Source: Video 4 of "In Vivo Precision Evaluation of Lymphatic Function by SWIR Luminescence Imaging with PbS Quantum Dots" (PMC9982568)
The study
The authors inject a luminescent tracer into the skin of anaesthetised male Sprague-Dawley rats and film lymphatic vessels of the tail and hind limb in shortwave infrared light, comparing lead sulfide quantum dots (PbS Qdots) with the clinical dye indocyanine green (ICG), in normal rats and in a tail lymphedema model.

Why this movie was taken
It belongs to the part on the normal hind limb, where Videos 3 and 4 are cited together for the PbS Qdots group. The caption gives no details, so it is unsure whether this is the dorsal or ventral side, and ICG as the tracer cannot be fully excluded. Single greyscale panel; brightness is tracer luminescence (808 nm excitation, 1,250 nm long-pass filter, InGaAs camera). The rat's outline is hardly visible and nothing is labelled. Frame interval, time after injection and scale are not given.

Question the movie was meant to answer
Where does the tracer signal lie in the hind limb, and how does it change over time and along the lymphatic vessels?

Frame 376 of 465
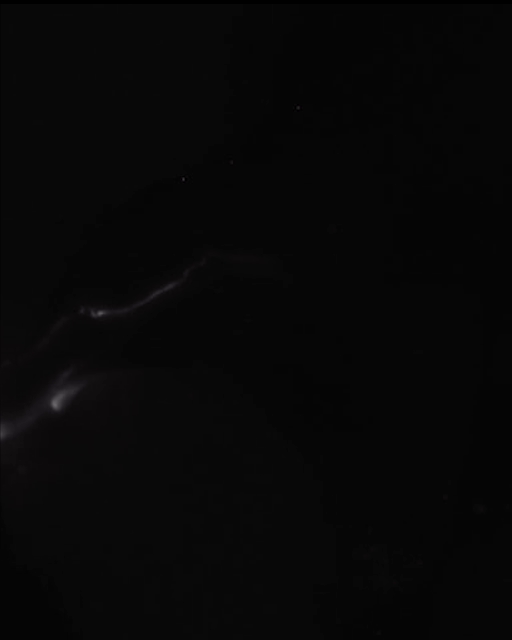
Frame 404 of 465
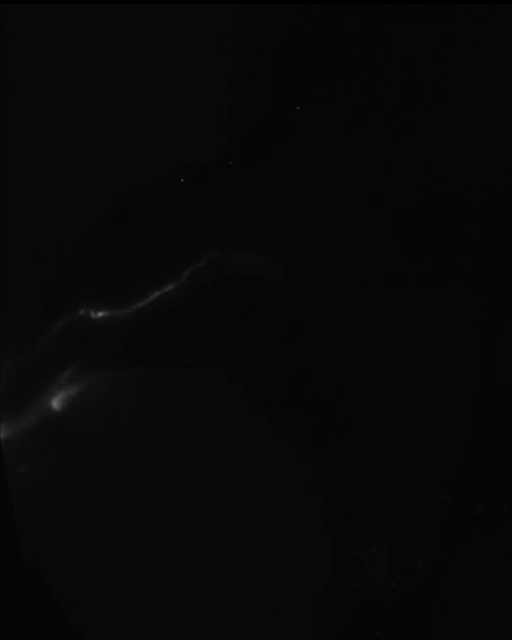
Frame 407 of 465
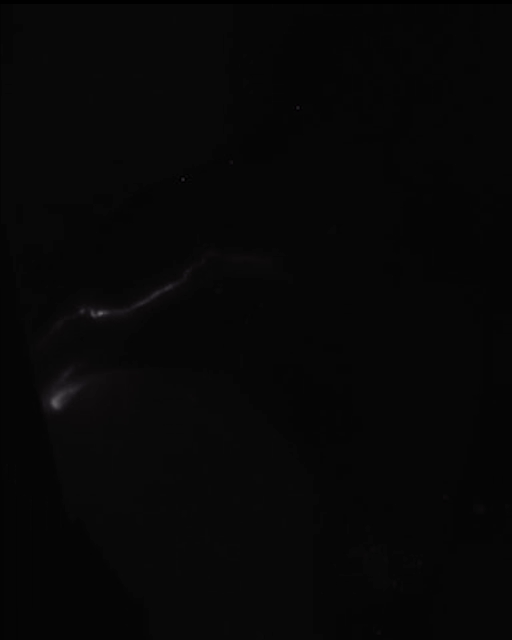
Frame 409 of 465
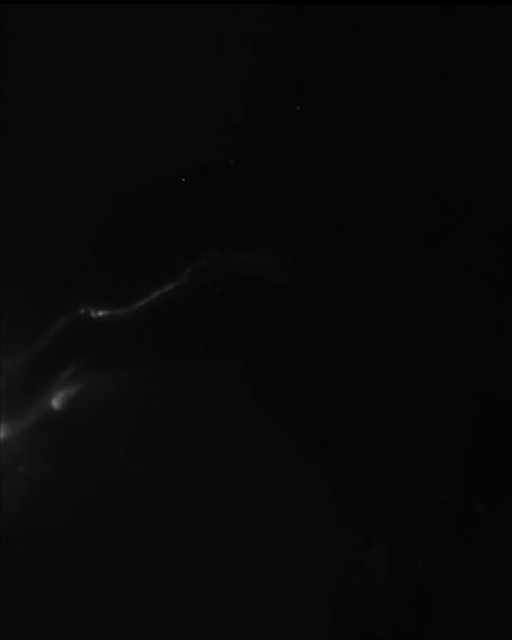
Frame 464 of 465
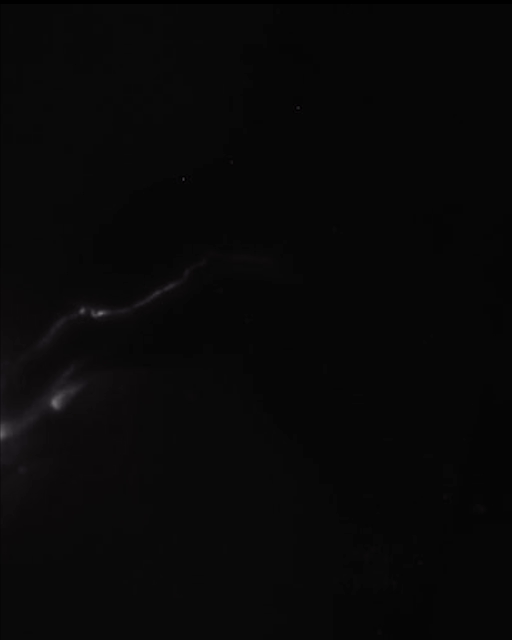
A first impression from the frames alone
A large bolus reaches the spot and seems to wait before being passed on. Extra lymph is visible at the field edge at frame 409. By frame 424 it forms a bright streak just upstream of the spot, while the spot itself is not yet raised. The spot flares only at about 430 and is clearly bright at 437. Delivery and onward transfer are thus separated in time. Passive flow pushed from the injection site should run through the spot as it arrives. A pause followed by transfer suggests a gate, such as a closed valve or a lymphangion that must contract before it ejects. In this reading outside pressure may fill the approach while the vessel's own cycle decides when the packet leaves. A high-resistance bend could also slow the front.

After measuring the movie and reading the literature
A lymph packet slows before entering a spot
In a rat hind-limb lymph vessel, one large packet of lymph took about 6 to 13 movie frames to get from one stretch into the next bright spot, while an earlier packet took about two, which fits the ordinary fill-then-squeeze cycle of a lymph vessel but could also be a slow push through a narrow stretch.

Collecting lymphatics pump in segments that fill, contract and empty through one-way valves. The first reader saw a large packet reach a bright spot, wait, then be passed on.

What holds: in 1 of 2 trackable packets, entry into the spot was delayed. The late packet fills the approach from frame 409; the spot half-rises at 426-427 and peaks at 430. From 20 px upstream to the spot it took 13 frames measured from the pre-409 baseline, but only about 6 from the 415-419 baseline. The earlier packet (386-396) took 2 frames over the same stretch. Drift is negligible.

What does not hold: it was not a full stop. The approach went on filling until 423-424, the thin stretch before the spot brightened throughout, and the spot was already slightly raised at 424. The packet was not clearly passed on either: the bend and distal vessel hardly gained, whereas the earlier packet raised the bend markedly. The arrival coincides with an occluder leaving in a single frame, so arrival time is uncertain.

Cause is untested. No wall, valve, pressure or frame interval is available. I favour a segment that fills and then ejects, at about 60%. The spot brightens repeatedly, and in 5 of 5 tabulated events the approach dims around that time, though only the event at 283 is uncomplicated. Against this, the approach never dims first: it falls together with the spot's rise in 2 of 5 and 2-3 frames later in 3 of 5. The tail of a packet leaving would look similar, and in the late event the fall runs roughly in order along the vessel. Slow passage through a narrow stretch therefore remains a serious rival, about 30%. The fast packet argues against a fixed resistance only if both were pushed equally, which is unknown.

Video 3 gives partial support: 2 of 4 windows chosen by eye show one segment dumping abruptly into the next, 1 of them after a documented hold. The tail movies were not tested.

The paper reports segmental pumping from these videos and a static profile in Figure 3h, not this delay. Valve opening with upstream contraction has been filmed in mice (PMC4785392), so the proposed mechanism is known. What is left is one slowed packet beside one fast one in an intact rat limb. An idea that deliveries advance the next beat is weak: one similar short interval (107-144) has no identified disturbance, and one supporting interval spans a limb movement.

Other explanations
(a) Slow passage of a packet through a narrow, bent, high-resistance stretch, its tail clearing the approach (about 30%). For: gradual brightening of s97-105, a nearly continuous slow front with the 415-419 baseline, ordered fall along the approach. Against: packet A crossed the same stretch in 2 frames, so a fixed resistance alone needs a weaker push for B (driving pressure unknown); the local notch at s80-86 and its refill.
(b) A closed valve near s95-107 that opens when pressure rises: compatible with the best explanation, not visible, untested.
(c) Removal of outside pressure or a cover at 409 delivered the packet: the coincidence is seen; what the occluder is or does is not stated in the passages read. It concerns arrival, not the delay.
(d) Step, glare or cut at 409 (about 10%): can shift the apparent arrival and so lengthen the delay; cannot make the later spot rise at 426-430, when the bend and background are steady.

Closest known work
Nearest, PMC4785392 (opened, passages): near-infrared imaging of mouse collecting lymphatics in vivo; the valve opens during contraction of the upstream lymphangion and closes shortly after the downstream one contracts; tracer infusion strengthens contractions. Same: the proposed fill, contract, pass-on sequence. Differs: exposed mouse flank vessel with labelled valves; no held packet in the passages read. Left as new: only one slowed packet beside one fast packet in an intact rat limb, mechanism untested.
PMC12148206 (opened, passages): rapid ejection and slower refilling, pressure sets the pacemaking site, refractory neighbours in a model. Differs: ex vivo rat mesentery with controlled pressure.
PMC13568506 (opened, passages): packet frequency, amplitude and width in rat hind limb by NIR. Differs: region traces, no front kymograph in the passages read.
PMC11425400 (opened, passages): SWIR quantum dots and ICG in rat; bolus transit velocity. Differs: no pause in the passages read.
PMC12632312 (opened, passages): pressure-induced rise in contraction rate, mouse popliteal vessels; relevant only to the early-beat lead.
PMC11292613 (opened, passages): stretch-and-release drainage and pulse frequency in people.
PMC3744037 (rat tail NIR transport): not opened.

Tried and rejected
First centreline made a false detour, replaced. Drift, repeat frames (64 in the file), encoder refresh, occluder glare and the 409 step were checked. Signal is not conserved: from 424 to 430 the approach loses 127 units while s95-120 gains 220, so brightness is not volume and transfer cannot be balanced. Video 3 segment lag correlations were weak (maximum 0.36) and do not establish ordered transfer. My earlier statement that a front pushed from behind could not dim the approach was too strong: the tail of a finite packet could. After 430 the s95-120 signal falls 572 to 494 while the approach recovers 562 to 614: small backflow or refilling, not separable. The first tracer front (frames about 20-60) was not timed as a further packet because the limb was still shifting by several px. No further analysis was run after the first hand-in; the call budget was used up.

